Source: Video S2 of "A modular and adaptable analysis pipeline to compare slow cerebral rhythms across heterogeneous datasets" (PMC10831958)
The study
The authors build a modular software pipeline (Cobrawap) and use it to characterize slow cortical activity (<1 Hz) in ECoG and wide-field calcium imaging recordings from anesthetized mice.

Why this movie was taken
It is an example calcium imaging recording as it leaves the pipeline's wave detection stage. GCaMP6f is expressed in excitatory neurons (Thy1-GCaMP6f mice); the right hemisphere is imaged wide-field (in the paper's maps, up is anterior and right is lateral). Mice were under ketamine/xylazine or isoflurane; which applies here is not stated. Colour is not raw fluorescence but signal phase in radians, -π to π, on a cyclic scale: 0 is a local peak, about -π/2 the beginning of the upstroke, pale at both ends. Small black arrows are presumably the optical flow, the estimated local direction of phase movement. White is outside the analysed region. Single panel; pixel 0.05 mm; imaging at 25 Hz; printed clock 0 to 39.92 s.

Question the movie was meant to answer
How is activity organized across the cortical surface over time, and how does it change from one episode to another?

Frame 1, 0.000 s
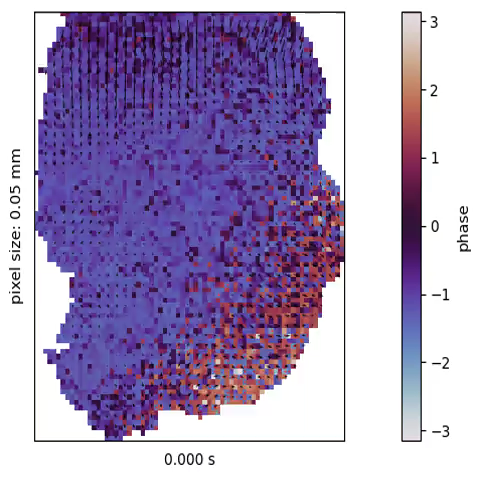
The system is the right cortical hemisphere of an anesthetized mouse, a sheet roughly 3.5 by 5 mm running from frontal and motor areas anteriorly to retrosplenial and visual areas posteriorly. Under anesthesia, cortical neurons are known to alternate between silent Down states, when they are hyperpolarized, and Up states, when recurrent excitation makes them fire together. Inhibition and activity-dependent potassium currents help end each Up state, and synaptic connections can carry the next one across cortex as a wave. GCaMP6f reports the summed calcium of excitatory cells, which lags spiking and decays slowly. Because phase discards amplitude, the map shows where each patch is in its cycle, not how strongly it fires. The movie asks where Up states start, how they spread, and whether successive ones repeat the same path.

At the first frame, most of the cortex shares a phase of about -1.3, just past upstroke onset, so a broad population is probably entering an Up state together. The anterior border is somewhat closer to its peak, with long flow arrows along the anteroposterior axis. Posterolateral cortex is out of step, at about 1 to 2, as if already declining. Its pixel-to-pixel scatter suggests weak or noisy signal, and phase estimates are least reliable at a recording's start, so one frame cannot establish an origin.

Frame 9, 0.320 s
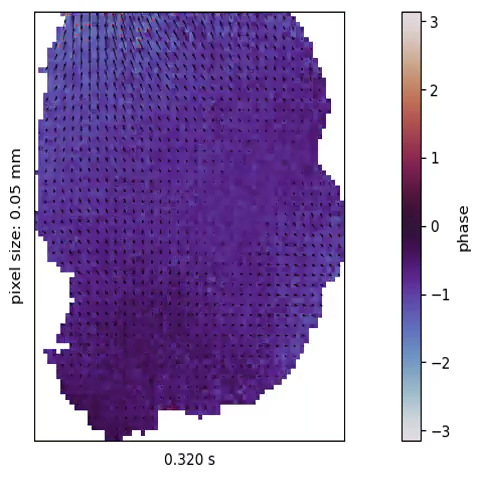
Excitatory cells across nearly the whole hemisphere are now probably in the rising part of one shared Up state, with posteromedial cortex ahead. The speckled disagreement between neighbouring patches has given way to a smooth map, as expected when a large common calcium rise outweighs small local fluctuations. Posteromedial cortex, probably retrosplenial and medial visual areas, is nearest its peak at about -0.4. Central cortex has advanced from about -1.2 to -0.7, the posterolateral rim reads about -0.9, and anteromedial cortex lags at about -1.3 to -1.5, just at upstroke onset. The gradient and the long anterior arrows fit activity spreading forward and toward the midline, perhaps through recurrent and long-range excitation, though a graded delay in a common input would look similar.

Midway, anteromedial patches briefly read 1 to 2, and posterolateral cortex left its "declining" phase within 0.16 s. Both are too fast for full slow cycles, so the earlier posterolateral decline was probably low-amplitude noise or an edge effect.

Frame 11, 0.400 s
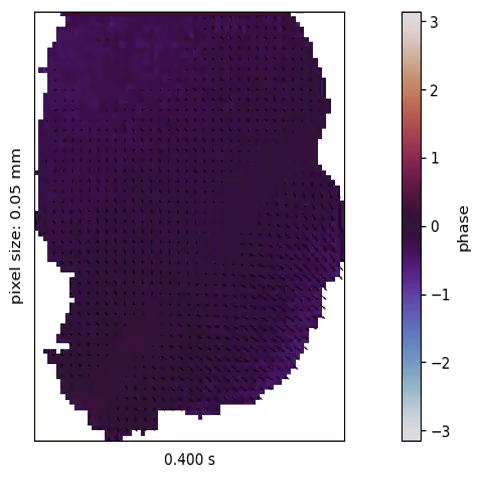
Excitatory cells across nearly the whole hemisphere reach the top of their shared calcium transient together. In 0.08 s central cortex advances from about -0.7 to just below 0, and posteromedial cortex is at or barely past its peak. Anteromedial cortex moves furthest, from about -1.3 to -0.3, so its lag has shrunk. A travelling wave with a fixed delay would not lose that lag so quickly. Late-recruited cells may be rising more steeply, perhaps driven by neighbours already in the Up state, although phase can run unevenly within a cycle. Because GCaMP6f lags spiking, firing has probably already begun to wane where calcium peaks.

The posterolateral margin now trails at about -0.3 to -0.5, with longer arrows apparently pointing toward it. Together with the weaker anteromedial flow, this suggests spread in two directions from a diagonal band linking lateral and posteromedial cortex.

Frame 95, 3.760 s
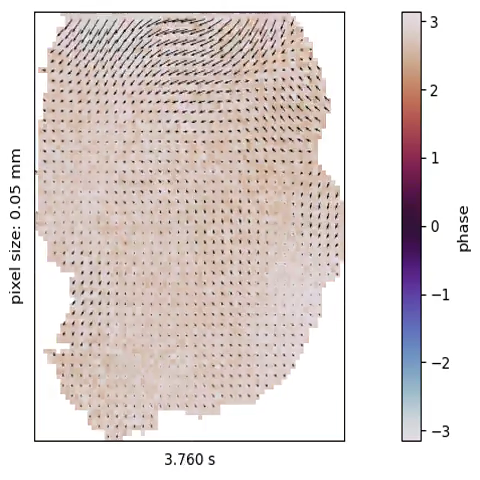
The cortex finishes one Up state, passes through a second and falls silent again, with a different regional order each time. In the first, anteromedial cortex rises late yet declines early, suggesting a shorter Up state there, while posterolateral cortex, probably including lateral visual areas, is still at its peak 0.56 s later. By 2.08 s most excitatory cells have passed their trough (about -2.3), but the posterolateral rim lingers near 1, roughly half a cycle away across a ragged border.

At 2.64 s that rim still reads about 1, central cortex peaks and anteromedial cortex is at -0.7, with flow pointing anteromedially. Either lingering posterolateral excitation seeded the second wave, or the rim stayed active through one long cycle and merely appears to lead.

Successive peaks in central cortex are about 2.3 s apart, roughly 0.4 Hz. Now nearly all regions sit near 2.5 to 3, a shared Down state, so decline was far more synchronous this time. The long, curving anterior flow is probably weak-signal noise.

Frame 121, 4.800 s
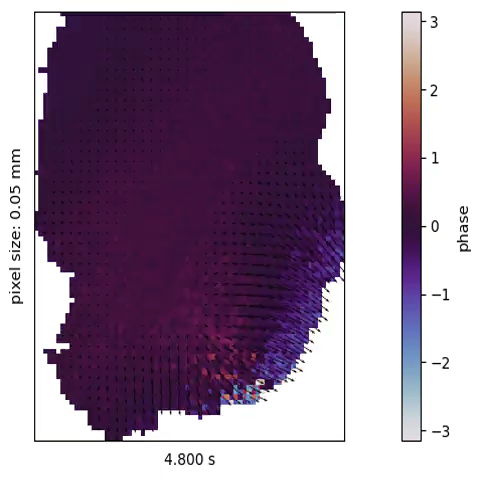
A third Up state now ignites at one focus and spreads outward, the clearest source so far. Around 4.16 s, out of the shared Down state, flow radiates from posterior cortex inside the lateral rim, possibly visual or parietal association areas. Because the rim was silent too, lingering rim excitation is unlikely to have seeded this wave; a local cluster of recurrently connected cells probably escaped first.

Cells at the focus begin their upstroke near 4.36 s, and anterior cortex about 3 mm away follows some 0.12 s later. That implies roughly 25 mm/s, close to speeds measured in other anesthetized Thy1-GCaMP6f mice [PMC7189682]; it suits synaptic relay, though long-range axons could help. The lateral rim, about 1.5 mm off, is recruited in about 0.1 s too. It then falters, falling from about -0.9 to -1.6 between 4.56 and 4.72 s, and its edge still trails near -1 now, while most cortex is at or just past its peak, about 2 s after the last.

The posterior edge of the focus scatters past 1 at 4.64 s and also falls back. A small local calcium peak may have preceded the main rise there, or the phase estimate slipped.

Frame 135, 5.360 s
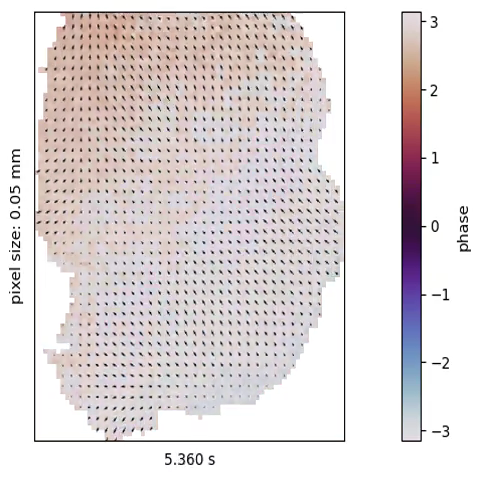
The third Up state now ends across the hemisphere, and excitatory cells near the posterior focus that fired first are also first to decline. By 4.88 s cortex at the posterior edge of the focus reads about 2 while most of the hemisphere is near 0.8. That order fits activity-dependent potassium currents or synaptic fatigue building up longest where firing began.

The lateral rim does not fit that account. Last to peak after its interrupted rise, it moves from about -1 to well past 1 in 0.16 s, then joins the leading edge of the decline. Its cells probably had only a brief or weak Up state, though a small signal can also make phase slip.

The shutdown then runs forward and medially, leaving anteromedial cortex last, at about 2.3 to 2.6 now while the rest nears the shared Down state. Its delay of roughly 0.1 s is small, partly perhaps because GCaMP6f decay smooths differences in when firing stops. In the first Up state anteromedial cortex quit early and the posterolateral rim lingered, so shutdown order is not fixed.

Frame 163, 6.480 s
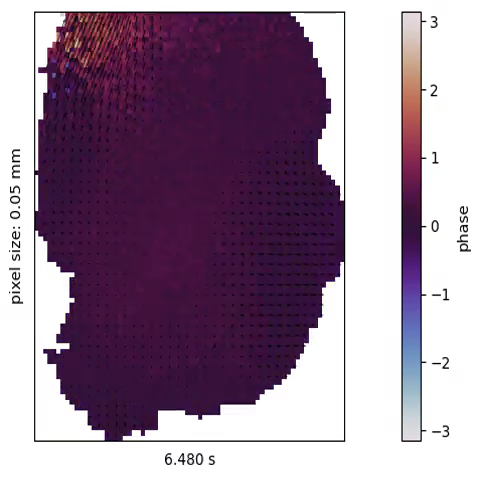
The cortex starts a fourth Up state that posterolateral cortex begins but anteromedial cortex completes first. Posterolateral cells leave the Down state first (about -2 at 5.60 s, when anteromedial cortex is still near ±3), and their upstroke sweeps the whole hemisphere between about 5.71 and 5.82 s, at roughly 30 mm/s. Posterolateral cells read near -0.3 by 5.92 s, yet at 6.08 s they are back near -2.4, with a second line of upstroke marks. Their first calcium rise probably faded after it had already spread, while the anterior cells carried on. This makes the small early peak suggested for the third wave more plausible.

Anteromedial cortex peaks around 6.08 s, and the peak reaches the posterolateral rim about 0.4 s later, roughly 10 mm/s and opposite to the upstroke. The posterior activity therefore probably triggered the anterior cells, whose firing may then have re-excited posterior cortex. Anteromedial and medial cells now slip back, medially from about 0.7 toward 0, perhaps a renewed rise. Central peaks are only about 1.6 s apart, so the rhythm varies too.

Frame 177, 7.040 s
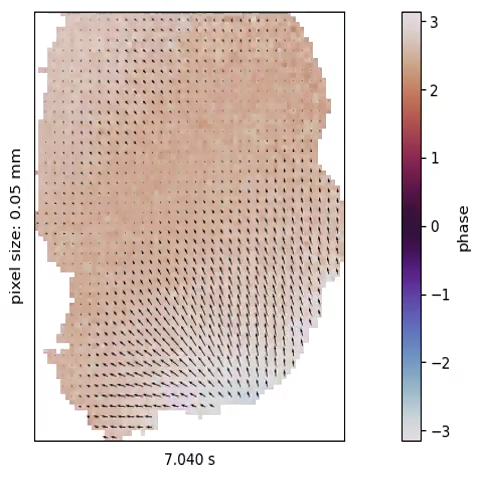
The fourth Up state ends across the hemisphere, with calcium decline led from two sides. Posterior-edge excitatory cells, although late to peak, are ahead by 6.72 s (about 1.6 against 1.3 elsewhere), and flow then radiates forward and medially from them. Anteromedial cortex is the second leader. A diagonal band from anterolateral to medial cortex trails, near 2.5.

Because the posterior edge also led the third wave's decline, but this time after peaking late, time since the local peak cannot explain shutdown order. Counting from the first upstroke, which began posteriorly, it could: the false start may have left potassium currents or synaptic fatigue that cut the second rise short. Alternatively, posterior circuits may sustain Up states poorly.

Anteromedial cells had scattered up to 2, yet return near 0 by 6.56 s before declining with the rest. That supports a brief renewed rise, though phase may have slipped.

The posterior edge is now at its trough (about ±3) while other regions still approach theirs. It may be first to recover and could start the next wave, but it has not reached upstroke.

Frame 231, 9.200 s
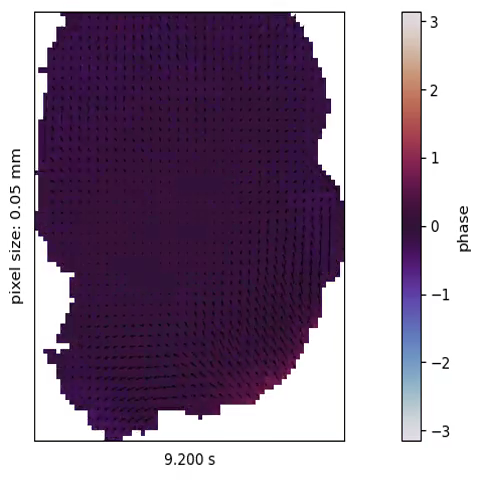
The posterior edge does start the next activity, as its early recovery suggested, but the cortex probably takes two attempts. By 7.36 s posterolateral cells read about -1.3, with upstroke marks along a diagonal front that crosses the hemisphere in about 0.15 s. Lateral cells race ahead, past their peak at 7.46 s, and activity spreads medially and forward from them. Posterolateral cells instead fall back to about -1.6 at 7.60 s and peak only near 7.70 s; at 7.76 s their edge reads about 0.3 while central and lateral cortex is near 2.5 and anteromedial cortex near 1.2. This repeats the false start of the fourth wave: posterior cells start first but do not hold on. The whole event was probably weak, though phase may have slipped.

After a shared Down state, posterior cells ignite again at 8.16 s. The upstroke advances about 1.7 mm in 0.32 s, roughly 5 mm/s and slower than earlier waves, while medial cortex rises on its own just ahead of central cortex. The margins nearly peak around 8.9–9.0 s, some falling back, before the hemisphere peaks together now. Full central peaks are nearly 3 s apart, perhaps because the weak event left fatigue to recover from.

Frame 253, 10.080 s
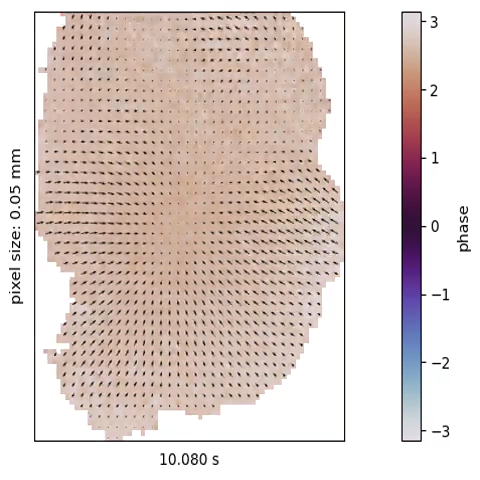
The fifth full Up state now ends across the hemisphere, as calcium decline starts at the posterolateral edge and finally closes in on central cortex. Cells at that edge, among the first to ignite, keep their lead (about 1.8 at 9.60 s against 1.2 to 1.4 elsewhere), while central cells, last to rise, are now last to fall, at about 2.5 against nearly 3 at the lateral and posteromedial margins. As in the third wave's first decline, this order fits fatigue building up longest where firing began.

Anteromedial cortex breaks that pattern. It lags at about 0.4 at 9.44 s, when central cortex is near 0.9, but has caught up by 9.76 s and then moves slightly ahead. Its Up state was probably shorter or weaker, as suggested for the first wave. Flow that first ran forward and medially therefore now converges on the centre, whose cells may be sustained longer by excitation from all sides, or may simply be clearing a larger calcium load. The remaining delay is only about 0.15 s, and the smooth decline shows no renewed rise.

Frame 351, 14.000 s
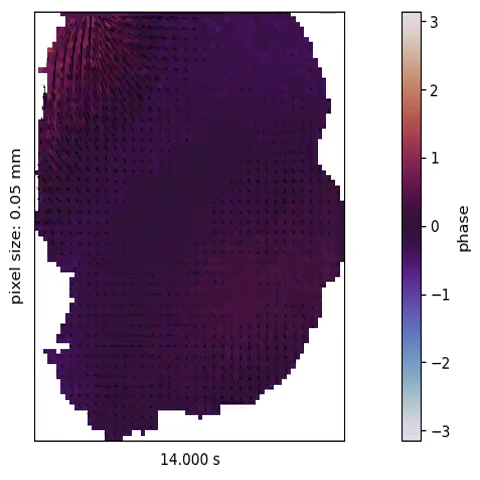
The front half of cortex now twice fires without the back half joining. Near 10.48 s anteromedial excitatory cells begin to rise, posterolateral cortex hesitating and falling back to about -2.7. Anteromedial cells peak at 10.70 s, decline, and by 11.04–11.20 s pass through their trough, a full local cycle of about 0.75 s. Meanwhile posterolateral cells climb slowly, and a diagonal upstroke front runs from them toward the anteromedial corner between about 10.9 and 11.25 s, near 12 mm/s. The hemisphere then peaks almost together at 11.4 s, anteromedial cortex slightly late. So the anterior activity faded locally, and a posterior-led Up state re-excited it; the decline is nearly simultaneous.

At 12.64 s the next rise radiates weakly from a posterior-central focus, then collapses to near ±3 everywhere except anteromedially by 12.80 s. Anteromedial cells peak at 12.92 s and central cells at 13.05 s, but posterolateral cortex returns to its trough without a peak. It then leads the next upstroke (13.44 s, anteromedial 13.60 s), until anteromedial cortex overtakes it, patches reading up to 1 against about 0 to 0.2 elsewhere now. GCaMP6f decays over about half a second [PMC7189682], so such quick cycles probably ride on calcium that never fully clears.

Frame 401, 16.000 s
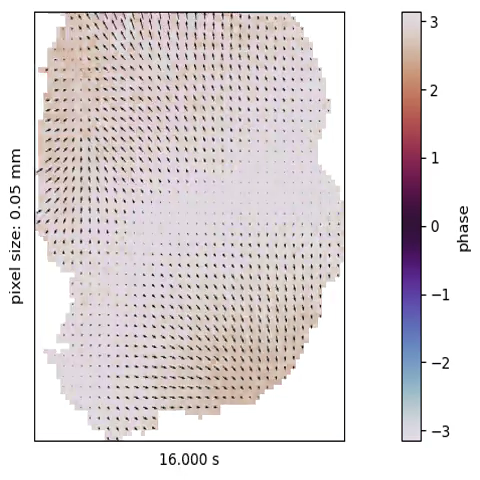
The cortex ends one Up state and passes through a brief further one, both ordered by which region recovers first. Posterolateral excitatory cells hold on longest: near 0 or just past it at 14.00 s, their edge slips back to about -0.8 by 14.16 s, suggesting a renewed local rise. At 15.04 s the rim still reads about 0.5, across a ragged border, while the rest is near the Down state, resembling the lingering rim seen at 2.08 s.

Anteromedial cortex, first to decline, is already at -2.6 then, supporting the brief Up state I suspected. It then leads the next upstroke, which crosses toward the posterolateral side between about 15.24 and 15.43 s at roughly 17 mm/s. The rim, still declining near 2.5 to 3 at 15.36 s, is at its peak with everyone else by 15.52 s. It joins with little or no visible Down state, so it was not refractory, though phase may have slipped.

By 15.68 s most cortex reads 1.2 to 2, and the diagonal band now leads the decline, whereas it trailed at 7.04 s. From upstroke to trough takes only about 0.7 s, so this Up state was short.

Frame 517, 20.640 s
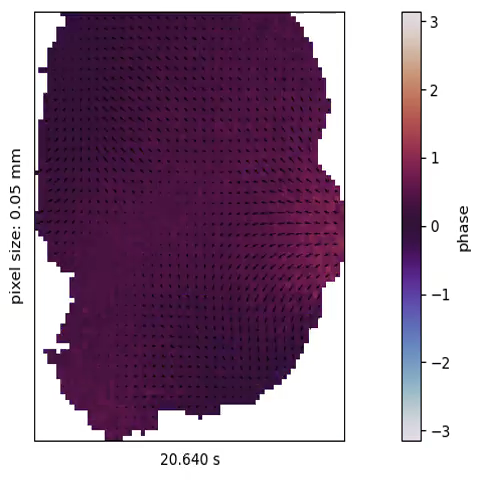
The cortex now runs the same two-step sequence twice: anteromedial activity that stops short of posterolateral cortex, then an Up state running the opposite way. At 16.80 s anteromedial excitatory cells read about 0.8, just past their peak, while posterolateral cells hover near -1.5. Anteromedial cells then decline and pass their trough at 17.12 s, as a diagonal upstroke front moves from posterolateral cortex toward them at roughly 9 mm/s (16.9–17.25 s). Posterolateral cells peak first (17.31 s), anteromedial cells last (17.51 s), their second peak in 0.8 s, and all share a Down state by 18.32 s.

At 19.04–19.12 s the anterior activity spreads further, through central cortex, but posterolateral cells fall back to about -2. A return front again starts there, reaching anteromedial cortex within about 0.2 s, near 17 mm/s (19.3–19.5 s). Anterior firing may excite the back subthreshold, or leave it rested and next to fire, as the earlier sequence at 10.7–11.4 s also suggests.

At 19.84 s a diagonal lateral-to-posteromedial band leads the decline, near 2. All regions then pass their trough, and posterolateral cells again start the next upstroke (20.15 s, anteromedial 20.38 s). Lateral cortex has overtaken them, near 0.8 to 1 now against 0 to 0.2 at the flanks.

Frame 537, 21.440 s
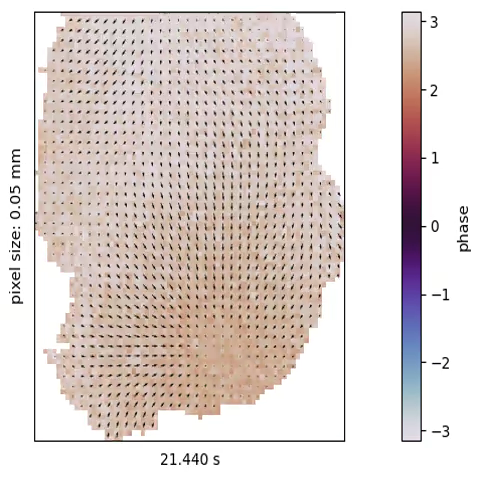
The activity that peaked at 20.64 s now ends across the hemisphere. Posterolateral excitatory cells hold on longest, and the shared Down state closes in on them. The diagonal band and especially its lateral end keep their lead: the lateral margin reads about 1.4 at 20.80 s, while most cortex is near 1.1 and posterolateral cortex near 0.8. Posterior cortex is still around 2.5 now, while anterior cortex nears 2.9.

Posterolateral cells were first at the upstroke (20.15 s) and near their peak by 20.48 s, yet linger around 0 and fall last. Their Up state, or at least their calcium peak, was therefore longer than elsewhere, which argues against posterior circuits sustaining activity poorly and against a fixed Up state duration. Anteromedial cells, last to rise, keep pace with most of the cortex during the decline, so theirs was shorter.

Phase advances quickly just after the peak and slows near the trough, as expected if GCaMP6f calcium flattens toward baseline.

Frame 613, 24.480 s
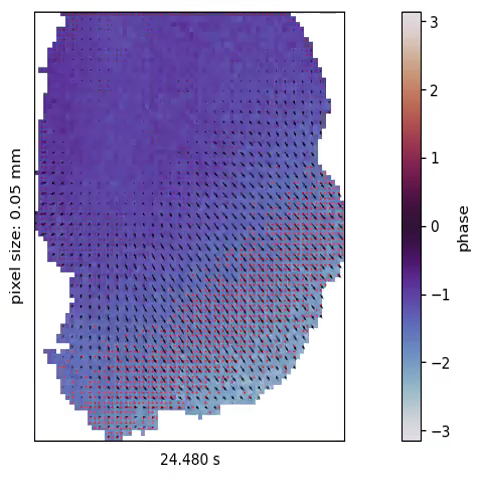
The cortex makes a partial anterior activation, then a full Up state along a nearly opposite route, and now returns to the first pattern. Anteromedial excitatory cells lead at 21.92 s (about -0.7), while posterolateral cortex is near -2.2 behind a diagonal line of upstroke marks. Anterior and central cortex peaks together near 22.05 s, but posterolateral cells rise only to about -0.8, scatter and are back near ±3 by 22.32 s. The activity probably faded before fully recruiting them, though phase may have slipped.

Those cells then lead the full Up state: its upstroke runs from them to anteromedial cortex between 22.54 and 22.70 s, roughly 23 mm/s, and the posterolateral side reads 0.5 to 0.7 at 22.96 s when anteromedial cortex is near 0. They nonetheless decline last, falling back from about 1 to near 0 at 23.20 s, which suggests a renewed local rise that prolonged activity there. This again argues against posterior circuits sustaining activity poorly.

Last to fall silent, they are again last to rise now. In all three rises the region last to reach the Down state lags next, as expected if potassium currents or synaptic fatigue must first clear, although phase may simply carry a lag forward.

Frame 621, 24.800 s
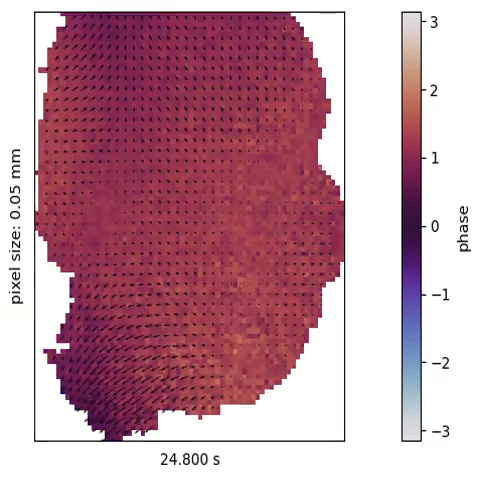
Posterolateral excitatory cells, last to start rising, become the first to decline, so this activity was probably slightly shorter there. Their upstroke trails the anteromedial one by about 0.1 s (24.52 against 24.41 s), yet the peak near 24.64 s is shared within a few hundredths of a second, and they now read about 1.4 while anteromedial cortex reads about 1. Late-recruited cells thus seem to rise more steeply, perhaps because most of the cortex already excites them. Central cells pass from about -1.1 to 1.2 in 0.32 s. That is quick, but phase often runs fast through a peak, so it alone cannot show that the event is weak. Neighbouring patches scatter a little again.

The lag has moved from the lateral rim to posteromedial cortex, probably retrosplenial or medial visual areas: about -0.4 at 24.64 s, its tip is near 0.3 to 0.5 now, with long flow arrows curving into it. Its cells may have been recruited later or sustained longer. If the last region to fall silent lags next, posteromedial cortex should start the following rise late.

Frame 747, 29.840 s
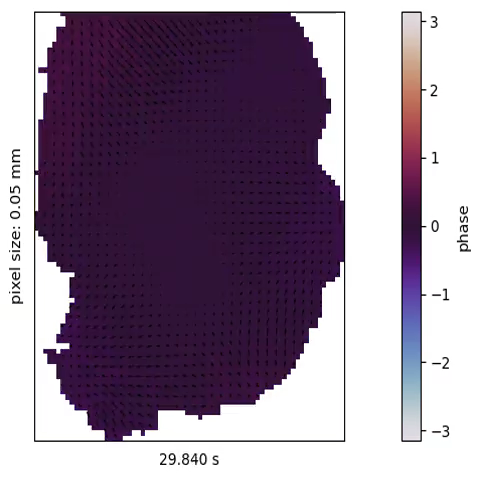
After a long quiet stretch, with phase near its trough from about 25.4 to 26.1 s, the cortex sends one Up state from front to back, then an event led from its margins, then one that starts posteriorly and becomes nearly synchronous. At 26.48 s anterior and medial excitatory cells carry the upstroke marks (about -1.6), while posterolateral cortex lags near -2.2. Posteromedial cortex is intermediate, so my prediction that it would start late is only weakly supported. By 27.36 s the delay has nearly vanished and all regions read about 1.4.

All regions pass their trough near 27.8 s. Posteromedial, medial and anterolateral margins then rise first, reaching about 0 or beyond at 28.16 s when central cortex is near -1, but the posteromedial and lateral cells fall back to about -1 before the hemisphere peaks together at 28.4 s. Those margins probably made another false start, although phase slip could look similar.

At 28.96 s anteromedial cells are last to decline (about 2.4, against nearly 3 posterolaterally), and they rise last: the upstroke starts posterolaterally at 29.29 s and reaches them at 29.46 s, roughly 23 mm/s. They catch up within 0.3 s and are now slightly past their peak (about 0.2). The last region to fall silent again lags next, as incomplete recovery predicts, but that lag need not last to the peak.

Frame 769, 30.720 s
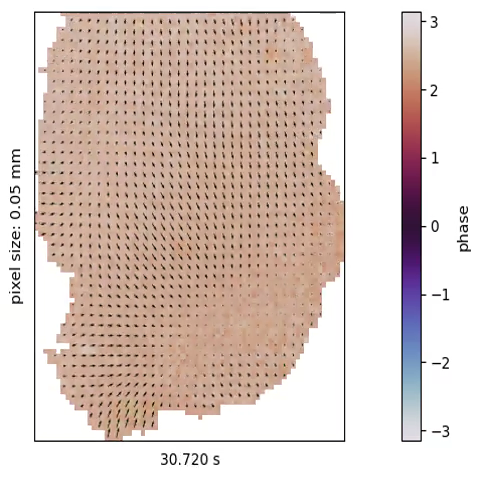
The nearly synchronous Up state now ends just as synchronously, but medial excitatory cells hold on longest at first. Anteromedial cortex was slightly ahead at the peak, yet by 30.08 s medial cortex reads about 0.7 while central and lateral cortex has reached about 1.1, with long flow arrows confined to the medial side. These cells were last at the upstroke and are now last to leave the peak, while posterolateral cells were first at both. This episode therefore fits activity-dependent shutdown that tracks time since onset, unlike the wave that ended at 21.44 s.

The lag, only about 0.1 s, is gone by 30.40 s (near 1.8 everywhere). Anteromedial cortex is even marginally ahead now, about 2.6 against 2.4 at the lateral margin, so its late decline was probably steeper. In cat neocortex, silence often begins more synchronously than activity [PMC4712264], which suggests a widespread stopping signal such as inhibition. That could act here, but GCaMP6f decay may hide small timing differences.

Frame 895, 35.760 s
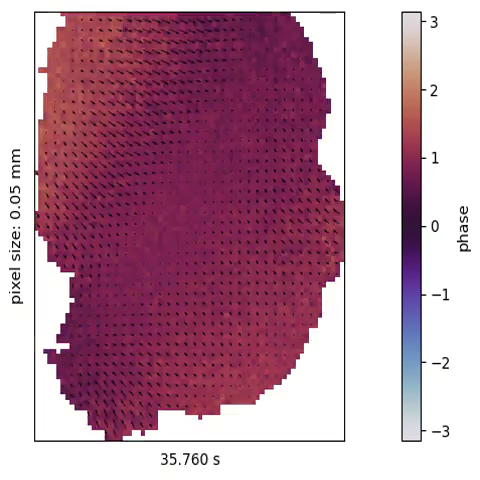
Leadership now alternates front and back four times. Anteromedial excitatory cells rise first at 31.36 s and read about -0.7 at 31.52 s, when posterolateral cortex has fallen back to about -2.6. Posterolateral cells then rise steeply, and all regions peak within about 0.1 s near 31.8 s, so the event recruits the whole hemisphere, though its cycle is short. By 32.40 s all are near the trough, posterolateral cells slightly ahead. They lead the next upstroke (32.58 s, anteromedial 32.70 s, roughly 30 mm/s), while anteromedial cells falter near -0.9 at 33.1 s and peak last.

After a shared Down state at 34.08 s, anteromedial and medial cells lead again, peaking at 34.40 s. The lateral rim falls back to about -2.7 before peaking about 0.1 s later, and the decline closes on a medial-central spot, last at about 2.3 by 34.88 s.

Posterolateral cells start the next rise (35.17 s, anteromedial 35.34 s) and reach about 0.5, but lateral and posterolateral cells fall back at 35.5 s while anteromedial cells continue. Anteromedial cells therefore lead the decline now (about 1.4 to 1.6), and posteromedial and anterolateral cortex trails near 0.7. Each pole may be rested while the other leads, so neither is a fixed pacemaker.

